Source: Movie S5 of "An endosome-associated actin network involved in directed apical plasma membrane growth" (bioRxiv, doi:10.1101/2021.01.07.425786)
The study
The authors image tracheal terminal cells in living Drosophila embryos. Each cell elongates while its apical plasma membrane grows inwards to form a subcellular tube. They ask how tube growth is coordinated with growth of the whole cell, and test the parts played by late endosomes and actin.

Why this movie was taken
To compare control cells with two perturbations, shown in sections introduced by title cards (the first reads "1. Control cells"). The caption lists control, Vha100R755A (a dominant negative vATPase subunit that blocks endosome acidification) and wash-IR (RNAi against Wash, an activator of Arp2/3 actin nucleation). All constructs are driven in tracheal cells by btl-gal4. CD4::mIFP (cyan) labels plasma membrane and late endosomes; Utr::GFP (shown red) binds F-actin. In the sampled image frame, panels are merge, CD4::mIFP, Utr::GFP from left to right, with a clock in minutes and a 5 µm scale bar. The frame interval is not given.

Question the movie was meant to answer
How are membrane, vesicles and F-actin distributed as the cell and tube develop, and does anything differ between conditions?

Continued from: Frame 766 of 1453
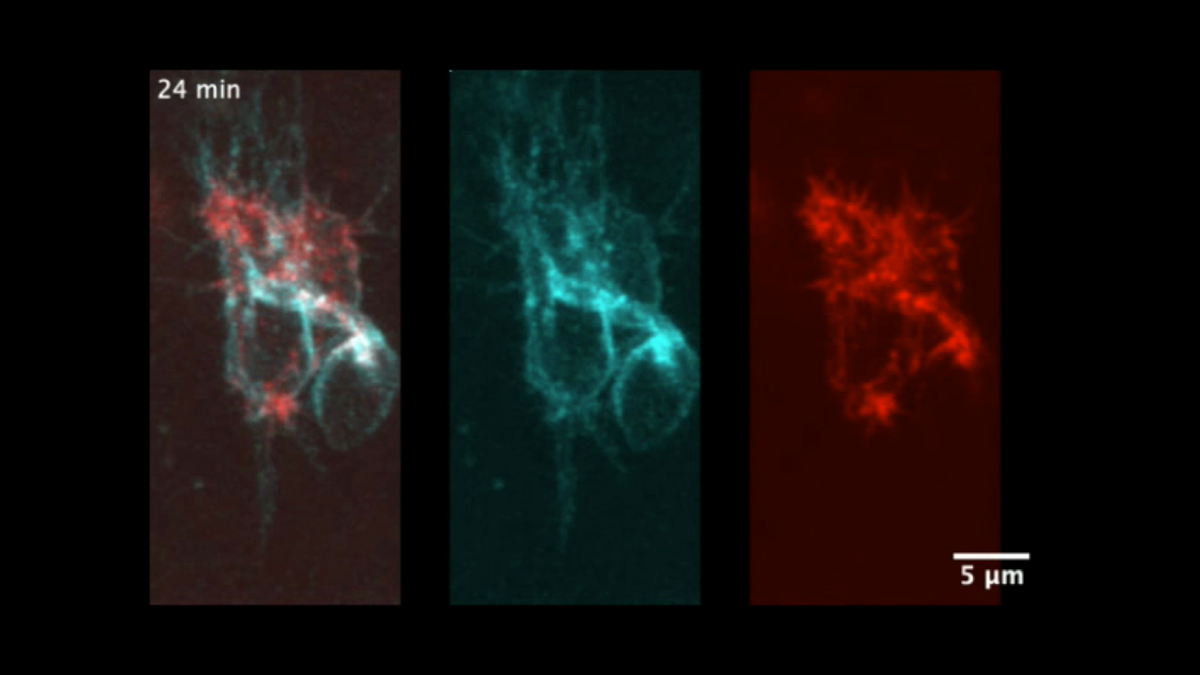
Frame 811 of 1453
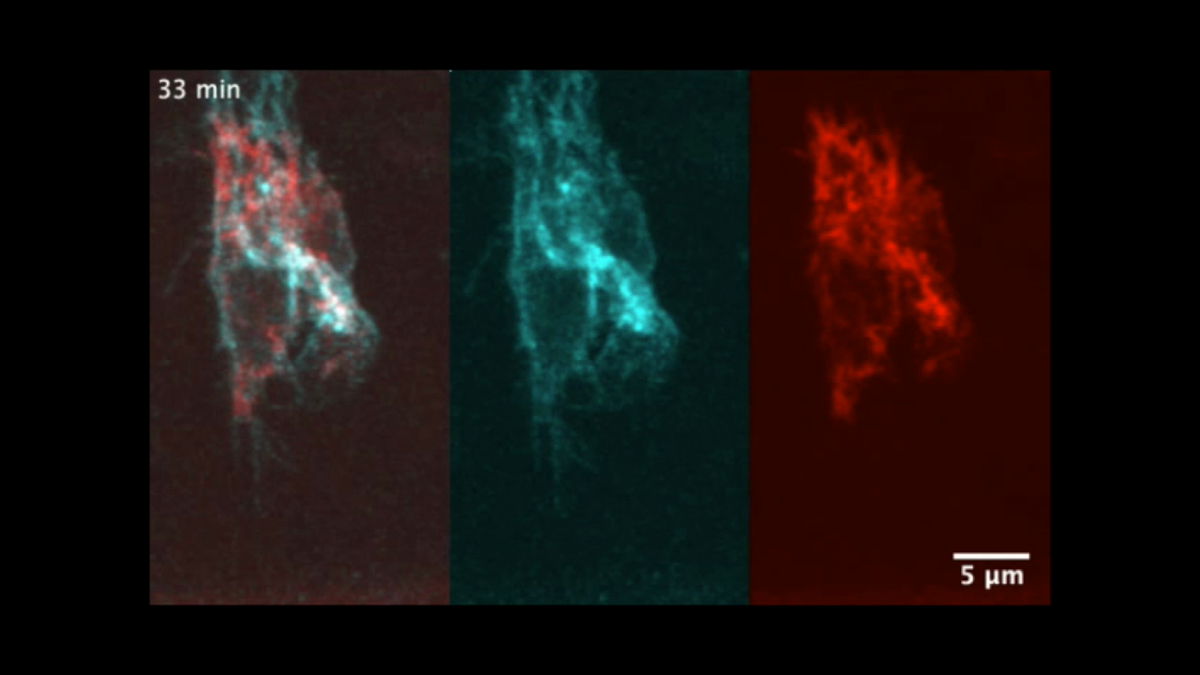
The Vha100R755A cell keeps extending its basal surface while the bright part of its probable tube does not lengthen with it. From 24 to 33 min the cell lengthens by about 4 µm end to end. The broad outgrowth's leading actin advances 4–5 µm, with filopodia ahead of it, but the bright stalk-cell junction shifts about 2 µm the same way; the narrow outgrowth's actin stays near its place. The CD4-positive track remains about 9–10 µm long and kinked, its inner end bending into the broad outgrowth, while its stalk-side stretch becomes thicker and more beaded in CD4 and Utr::GFP.

A CD4 punctum, probably a late endosome, appears near the track's inner end by 27 min and moves about 5 µm into the broad outgrowth's actin by 33 min. At 31 min thin CD4 strands link it to the track, perhaps transient tubules or nascent apical membrane, but they do not persist. Blocked acidification thus leaves endosome movement possible, and the punctum still runs ahead of the track as in the control, though with less tube extension behind it. The neighbour's fading outline coincides with a field change, so probably reflects focus.

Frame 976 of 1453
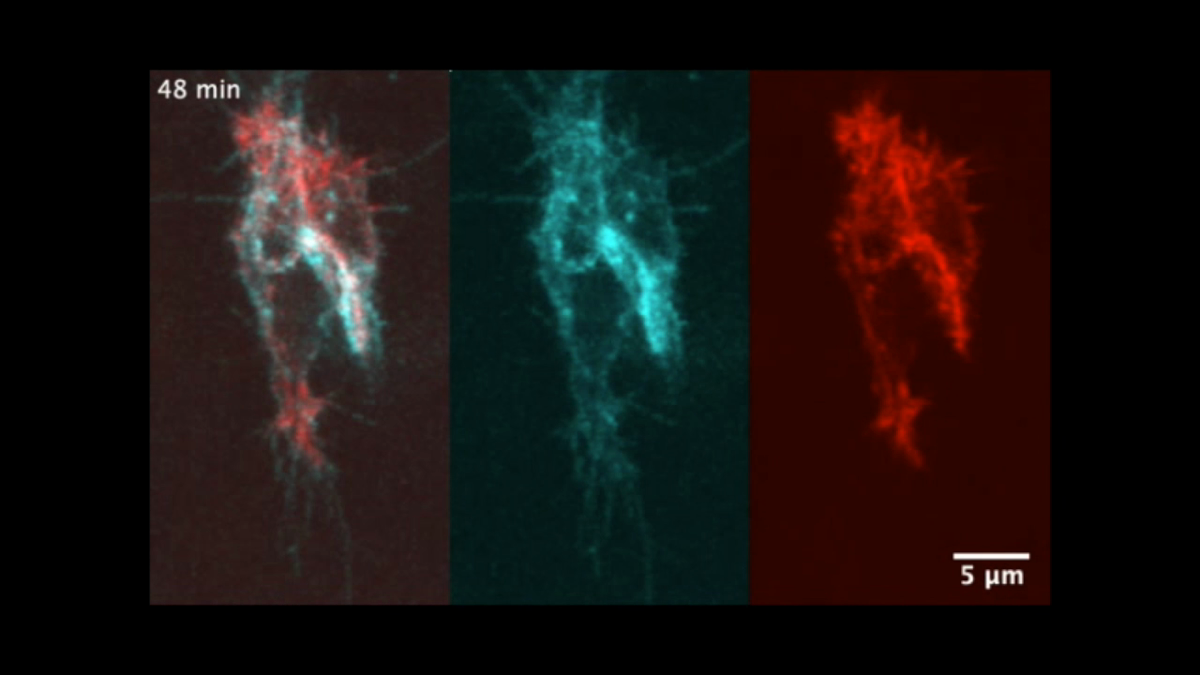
The Vha100R755A cell now sends probable late endosomes into both of its outgrowths. At 37 min, where the authors place asterisks, a bright CD4 punctum sits in the broad outgrowth's actin about 6–7 µm beyond the thick track, and a weaker one lies near the nucleus, toward the narrow outgrowth. The bright one lasts until about 41 min. A punctum, perhaps the weaker one, then appears deeper in the narrow outgrowth and reaches its actin patch at 44–46 min, where no track follows. Neither is distinct by 48 min. Endosomes thus reach tip actin without acidification, but not at the end of one aligned tube as in the control.

The thick track is an arch by 37 min and a smooth cord by 48 min, about 8–9 µm long, with a continuous Utr::GFP core flanked by CD4. From its inner end, a thinner CD4 line with faint Utr::GFP curves round and turns into the broad outgrowth, where the kink had been. If this is tube, the tube is longer than its thick part and bends back on itself, but a membrane fold could look the same. Another thin line of CD4 and actin runs straight forward by 48 min.

The broad outgrowth's actin makes little net advance, while the narrow one's moves outward about 2–3 µm behind long filopodia. The cell is thus extending in the control's direction without a visible tube there.

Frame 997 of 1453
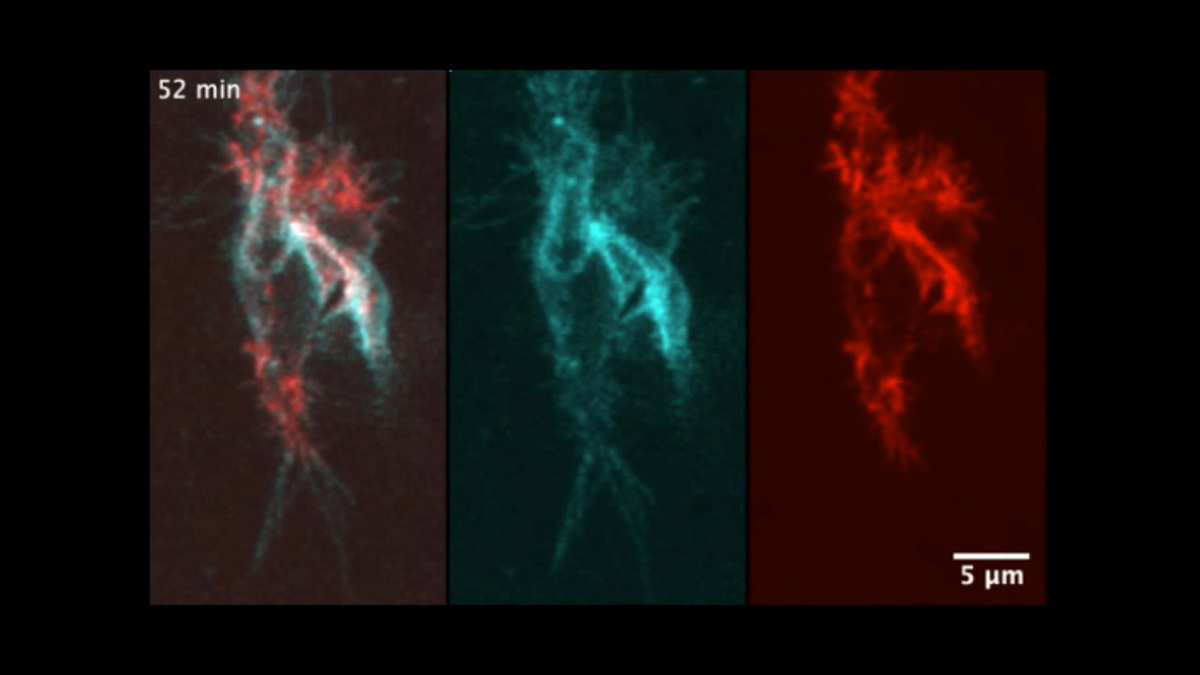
The Vha100R755A cell keeps pushing its basal surface forward, while the thick part of its probable tube changes shape rather than extending with it. The broad outgrowth's actin separates into two groups by 49–50 min: one advances at least 1.5 µm and leaves the field, while the other fans sideways with short protrusions. The thick track's inner end shifts less than 1 µm.

From 50 min a second CD4- and actin-positive strand peels from the nuclear side of the track, and by 52 min the two enclose a dark wedge. This could be a looped or locally dilated tube, but a gap between folded membranes is equally possible.

The forward line and the curved one now form the two sides of an elongated CD4 loop, about 3 µm wide and closed at its base. It could be the outline of the narrowing outgrowth or a tube doubled back, which these markers cannot separate. A bright CD4 punctum, probably a late endosome, is visible at 52 min about 7–8 µm beyond the thick track, again away from its end. In the narrow outgrowth, filopodia regroup without net actin advance.

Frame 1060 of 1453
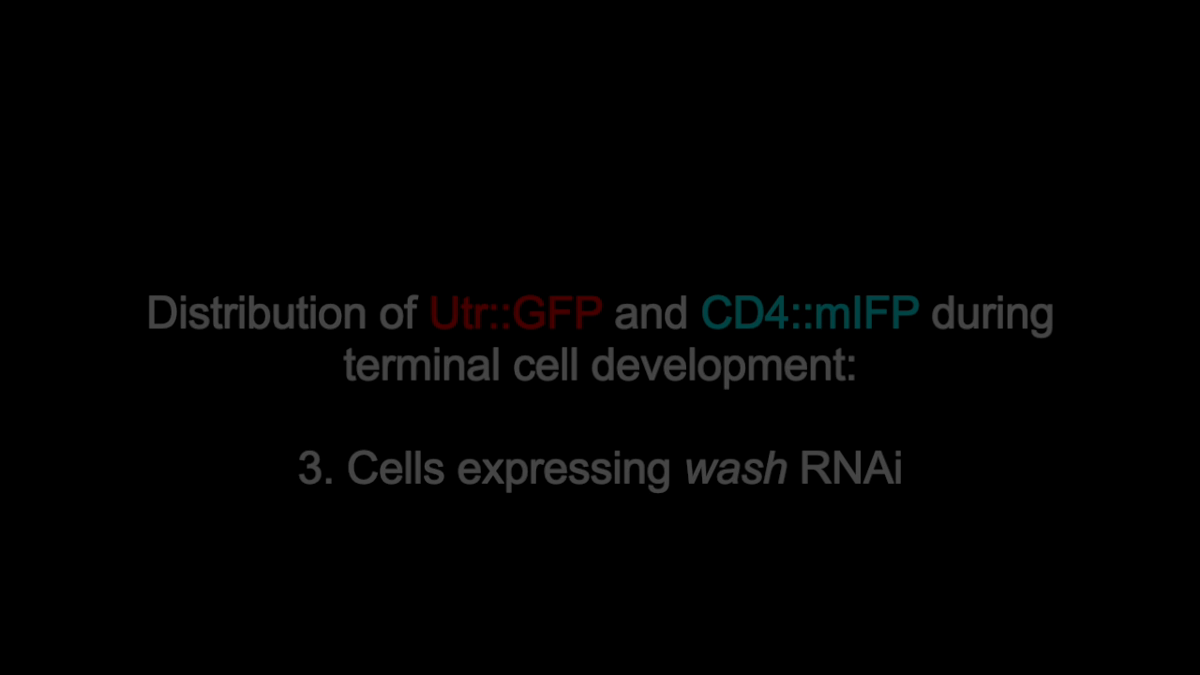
The Vha100R755A cell does nothing further: its record is held at 52 min and then ends. Over that time it kept two basal outgrowths, and CD4 puncta appeared in both. The thick part of its probable tube was remodelled but stayed about 8–11 µm long and lay on the side of the broad outgrowth; only ambiguous thin membrane lines led further. In this one cell, blocked acidification seems to uncouple tube course from cell growth more than it stops outgrowth or endosome movement. A difference in stage from the control remains possible.

The next cells express *wash* RNAi. In other cells, Wash activates Arp2/3 on endosomes, and the branched actin helps sort and bud off recycling membrane. If this pool links late endosomes to the tube or tip actin, its depletion should misplace puncta or the tube, while filopodia and cortical actin, which use other nucleators, should largely persist. Knockdown may be partial, so a mild effect would not exclude a role for Wash. No *wash* RNAi cell is visible yet.

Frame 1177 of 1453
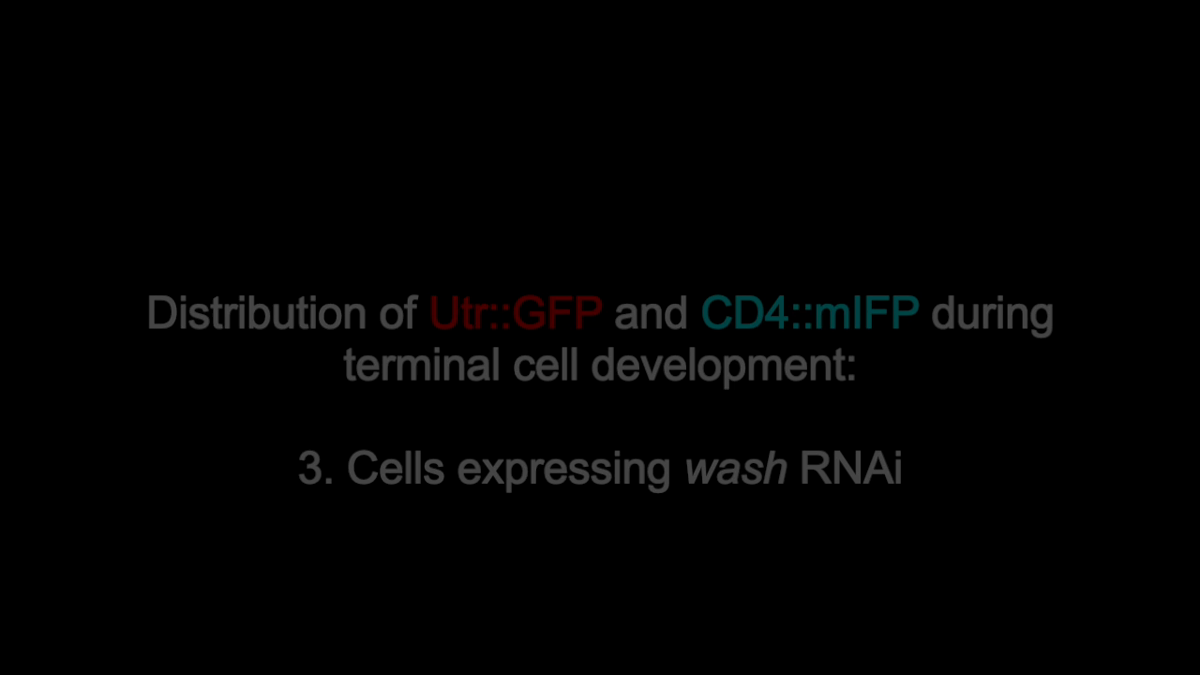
The *wash* RNAi cell has not appeared yet, because the title card fills this interval, so its tube, endosomes and actin still cannot be compared with the other two.

Two points will shape the reading when it does. RNAi removes mRNA, not existing protein, so Wash made before the driver came on, including any supplied maternally, may persist into these few hours of tracheal growth. Loss of Wash could therefore be incomplete, particularly early on. The endosomal actin pool is also probably small beside the tip meshwork that surrounded the control puncta, so its loss could be hidden there. Puncta in actin-poor cytoplasm would be more informative. If puncta divide between outgrowths and the tube fails to follow one of them, as in the Vha100R755A cell, that would be consistent with acidification and Wash serving a common endosomal step, but would not establish their order.

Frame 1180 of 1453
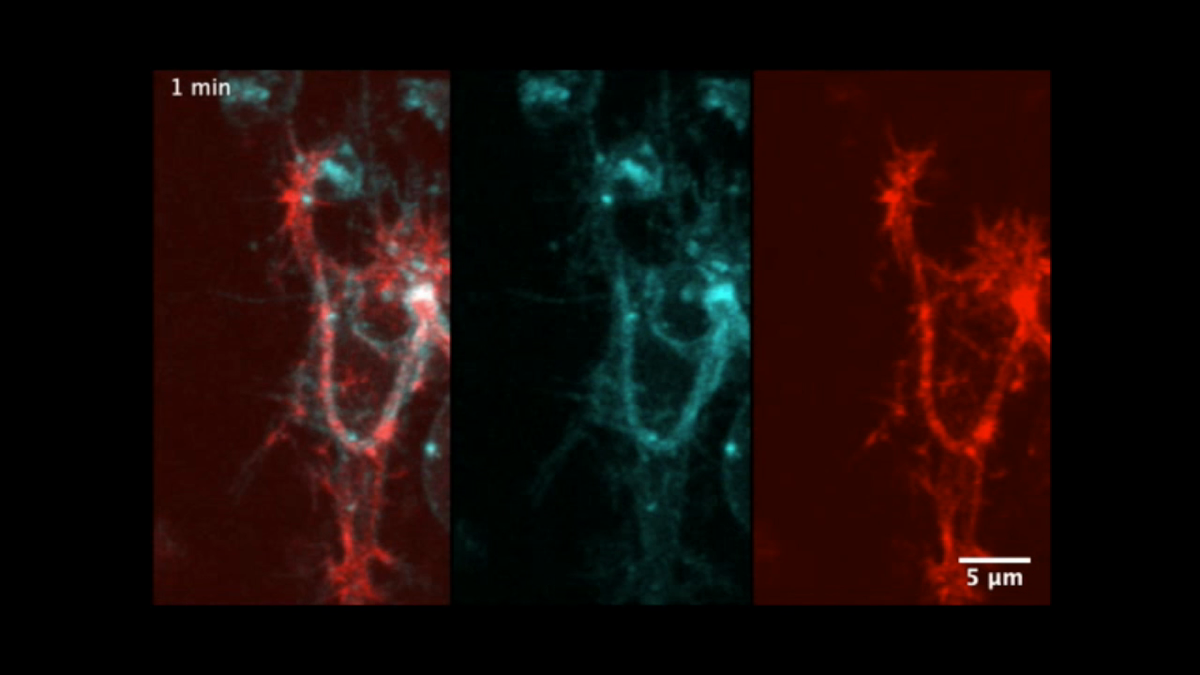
The *wash* RNAi cell has already grown a long probable tube by 1 min, but the tube's course departs from one of its outgrowths. From an intense CD4- and actin-rich focus, possibly the stalk-cell junction, a CD4-positive track with Utr::GFP along it runs about 11–12 µm toward one actin-rich protrusion, on the side toward which the control cell grew. It then turns back and runs at least another 12 µm toward a second protrusion with an actin-rich tip. The first protrusion extends about 10 µm or more beyond the bend, with only faint CD4 and flanking actin strands that probably mark its cortex.

Wash depletion has therefore prevented neither membrane growth nor actin assembly along the track and at the tips. CD4 puncta, probably late endosomes, lie at the bend, along the returning arm and near its tip. Too little Wash-dependent actin might have let the tube be steered away from the first tip, but a normal second branch or overlapping cells could look similar. The tube is longer than the control's at 0 min, so the stages may differ.

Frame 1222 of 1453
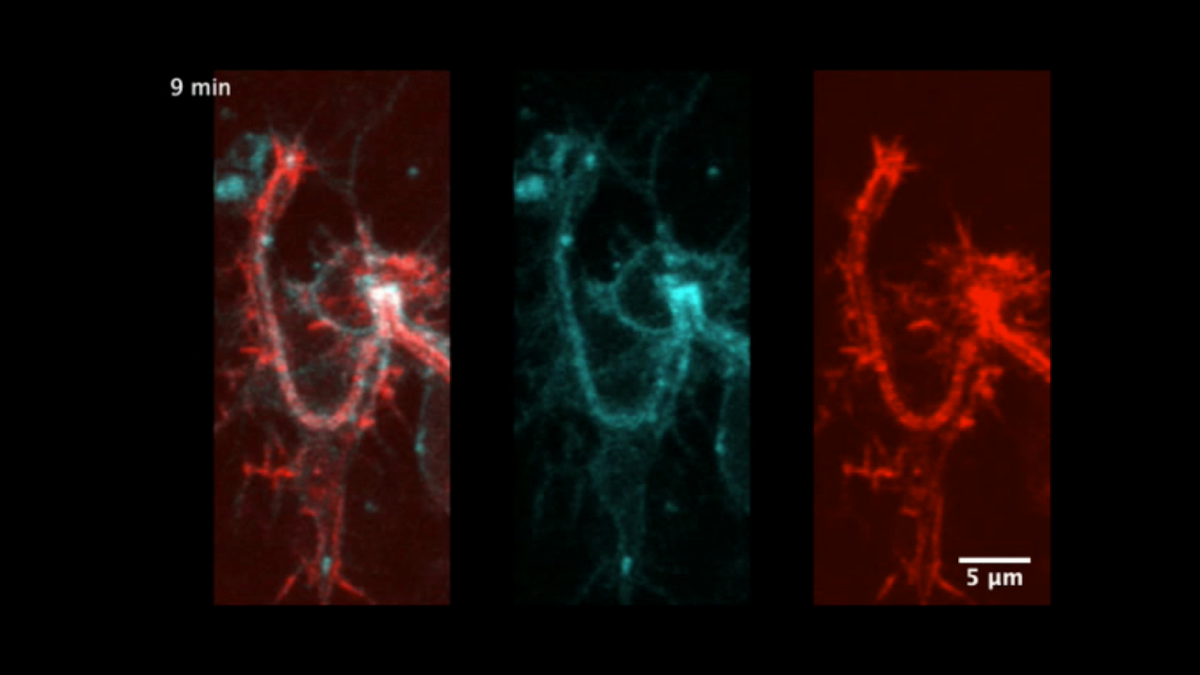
The *wash* RNAi cell delivers a probable late endosome to the outgrowth that its tube has turned away from. A CD4 punctum lies about 6–7 µm beyond the bend at 2 min, and by 5 min one is within the first protrusion's tip actin, about 10 µm from the tube, where one remains visible to 9 min. Other puncta stay along the returning arm and at the second tip, so endosomes serve both ends, as they did in the Vha100R755A cell.

The tube meanwhile does not follow. Its bend rounds from a V into a U and draws about 1.5 µm toward the stalk end, while the actin-rich tip beyond it persists, leaving a gap of about 12 µm. Tension or widening of the tube could round the bend without any growth. The second tip curves inward with little net advance.

Utr::GFP now follows much of the track as a thicker, finely beaded sheath, so Wash-depleted cells can still organise actin around the tube. A second actin-lined track joining the bright focus supports it being the stalk-cell junction. The CD4-rich bodies passing the second tip are probably other cells, perhaps haemocytes.

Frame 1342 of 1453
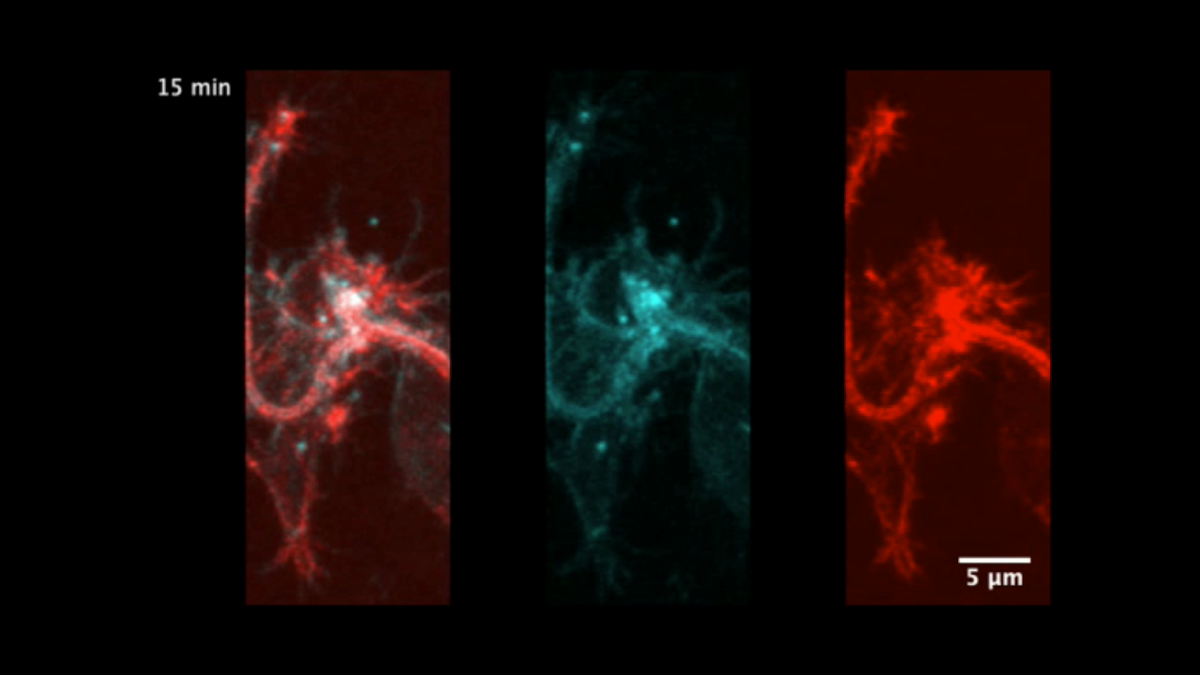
The *wash* RNAi cell keeps both outgrowths, and lengthens slightly on the side its probable tube enters. Between 11 and 15 min the second actin-rich tip moves about 2 µm further from the U-bend, while the returning arm also swings sideways. The outgrowth the tube bypasses keeps its reach of about 11–12 µm beyond the bend, apart from a brief dip at 12 min. Its actin-rich side spike disappears and its actin strands converge on a short fork, so it narrows more than it retracts.

At 11 min, where the authors place asterisks, one CD4 punctum sits on the returning arm about 5–6 µm behind the second tip and another just beyond the bend; smaller ones lie in both tips. By 15 min two lie in the second tip and one remains beyond the bend, while the one in the bypassed tip has faded since 13 min. Probable late endosomes thus divide between the misrouted tube and the bypassed outgrowth. Wash depletion may misdirect the tube while leaving its growth machinery active, although sideways drift cuts off part of the returning arm.

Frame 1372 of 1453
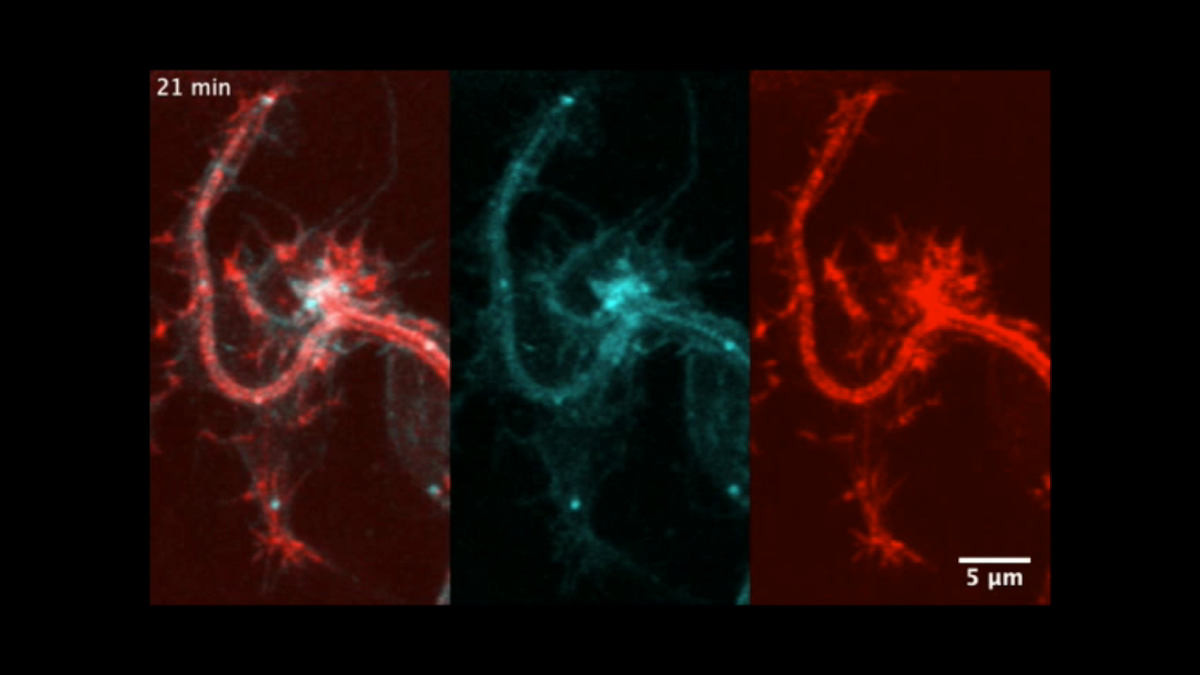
The *wash* RNAi cell has kept its probable tube continuous through the U-turn and up into the second outgrowth, so the tube passes the first outgrowth without a visible branch into it. With the returning arm back in view from 20 min, CD4 is flanked by paired Utr::GFP lines along roughly 30 µm, from the junction almost to the second tip. Wash depletion therefore leaves the actin sheath well organised. In larger Drosophila airways, *wash* mutants even carry denser apical actin bundles (PMC6522504), so other nucleators probably build this sheath.

The second tip advances only about 1–2 µm, mostly late in the interval as its splayed actin narrows into a sleeve. Its two CD4 puncta become one near the tube end, as in the control. In the bypassed outgrowth, a CD4 punctum stays just beyond the bend until 19 min. One then appears about 4–5 µm nearer the tip, which could be rapid motor transport or a different endosome. That tip retains its actin and its reach, so endosomes still occupy an outgrowth the tube does not enter.

